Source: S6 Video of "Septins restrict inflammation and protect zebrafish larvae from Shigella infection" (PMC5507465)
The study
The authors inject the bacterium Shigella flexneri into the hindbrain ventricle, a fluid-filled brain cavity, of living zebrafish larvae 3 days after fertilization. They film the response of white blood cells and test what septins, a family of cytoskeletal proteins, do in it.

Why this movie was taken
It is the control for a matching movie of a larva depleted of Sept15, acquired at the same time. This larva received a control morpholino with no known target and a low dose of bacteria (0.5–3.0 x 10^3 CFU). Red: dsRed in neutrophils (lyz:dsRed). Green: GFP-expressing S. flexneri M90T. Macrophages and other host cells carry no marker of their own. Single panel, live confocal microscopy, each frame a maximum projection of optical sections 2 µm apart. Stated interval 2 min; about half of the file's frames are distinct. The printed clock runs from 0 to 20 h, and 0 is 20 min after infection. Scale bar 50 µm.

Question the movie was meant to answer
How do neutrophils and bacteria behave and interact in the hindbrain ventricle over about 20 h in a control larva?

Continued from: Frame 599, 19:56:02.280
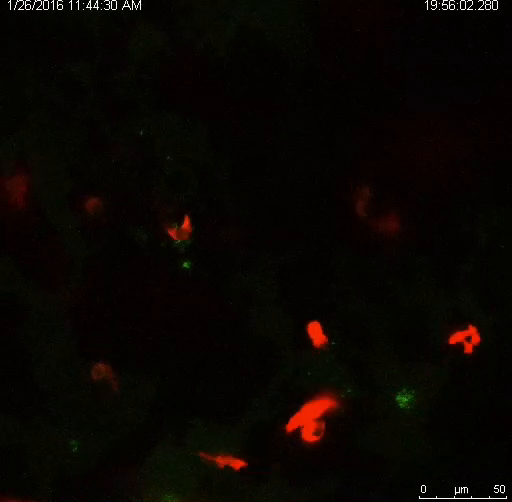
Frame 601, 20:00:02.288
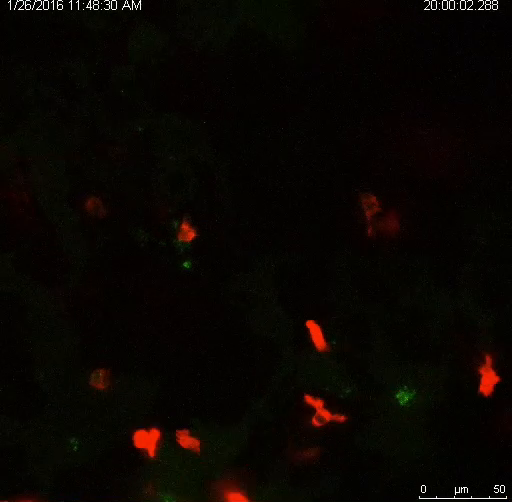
At 20 h, the neutrophils are still quick and well able to crawl, while the remaining GFP pockets stay put and bright, so persistence probably reflects sheltered bacteria or weak signalling to neutrophils rather than poor motility. The large dsRed patch near the former core has opened within 4 minutes to leave one branched neutrophil, supporting overlapping cells. Its round hollow, about 6 µm across, shows no clear GFP: an emptied phagosome, the nucleus or a curled cell body could look like this. If the peripheral neutrophil is the same cell, it crawled about 25 µm, roughly 6 µm/min. Two compact neutrophils now lie near the second focus, but their origin is untraceable.

The neutrophil straddling the GFP granules has contracted to one side, leaving granules and the bright speck in place. The rounded GFP body has no neutrophil on it and is about twice as bright as when it formed around 16 h, which fits bacteria surviving in a macrophage better than inert debris. One dim neutrophil has rounded up with a faint GFP tinge, while another extends a tail, so dimness alone does not indicate death. The larva ends with few bacteria and no swarm, contained but not visibly sterile.

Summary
*Shigella* cannot swim, so clearing it depends on phagocytes coming to it. At 0 h a dense bacterial population filled much of the imaged region, with one neutrophil in view. GFP fell by roughly 40% in the first 76 min, before neutrophils massed. Neutrophils reached the bacteria by 48 min, numbered about a dozen by 2.5 h, and swarmed over them from about 3 h 16 min. Until about 7.7 h the swarm repeatedly packed and loosened within minutes, probably following shifting bacterial and host attractants. Neutrophils overlapping speckled GFP suggest phagocytosis, yet many contacts left bacteria in place. Rounded GFP clusters and rings, possibly infected unlabelled cells, outlasted repeated visits, and several broke up between 7 and 8 h.

As GFP declined, the neutrophils dispersed: by 9.9 h they worked mostly as separate cells, and by 12.3 h GFP was a few per cent of its starting level. A second focus away from the swarm did not follow this course: it brightened, faded, flared into a bright rounded body by 10.5 h and came apart at about 11 h. GFP was lowest around 14–16 h. A group of granules then moved together out of the former core, formed a rounded body and about doubled in brightness by 20 h. At 20 h about ten neutrophils and a few bright pockets remained, so the infection was contained but not visibly sterile.

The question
In this control larva, neutrophils are recruited within hours, swarm on the bacteria, probably engulf many of them, and disperse as the bacteria decline. The movie answers clearly for recruitment, swarming and the large fall in GFP (0:00, 5:08, 5:40, 12:20), and shows a small late rise (17:24, 20:00). It answers only partly for the interaction itself. Overlap in a projection cannot prove uptake, macrophages are unmarked, GFP does not report viability, and bleaching or movement out of the imaged depth may add to the decline. Neutrophil death was not clearly seen, but cells could not be traced individually. Another control larva of the study also showed a small late GFP rise, which later declined. In the matching Sept15-depleted larva GFP first fell, then passed its starting level by about 11 h. Single larvae still cannot establish what Sept15 does; that needs replicates.

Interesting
1. Rounded GFP bodies may be infected macrophages that shelter bacteria. Two rings persisted despite neutrophil contact (5:08, 5:40), and one swelled into separate rods at 7:52–8:00 with no neutrophil over it; the second focus flared and burst near 11 h; the late body brightened after 16 h. Moderately sure they are host cells, less sure of rupture and bacterial growth. Test with an mpeg1 macrophage reporter, a membrane-integrity dye, a bacterial growth reporter and macrophage depletion.

2. Some neutrophils had round hollows with GFP-tinged contents (12:20), and dim neutrophils appeared late. They may be digesting bacteria in large phagosomes, with dimming from bleaching, reporter loss or early death. Moderately sure of cargo, unsure of fate. Test with a neutrophil membrane marker, a pH-sensitive bacterial reporter, a death dye and photoconverted single cells.

3. Chains of smooth, blunt dsRed bodies recurred on the same route (4:00, 5:24, 7:20, 12:20), and one smooth body reached about 140 µm (5:00). Each is probably one or a few neutrophils moving fast, perhaps in a vessel, and imaged in successive sections. Fairly sure of repeated imaging, unsure of the vessel and of direction. Test with a kdrl vessel reporter and fast light-sheet imaging.

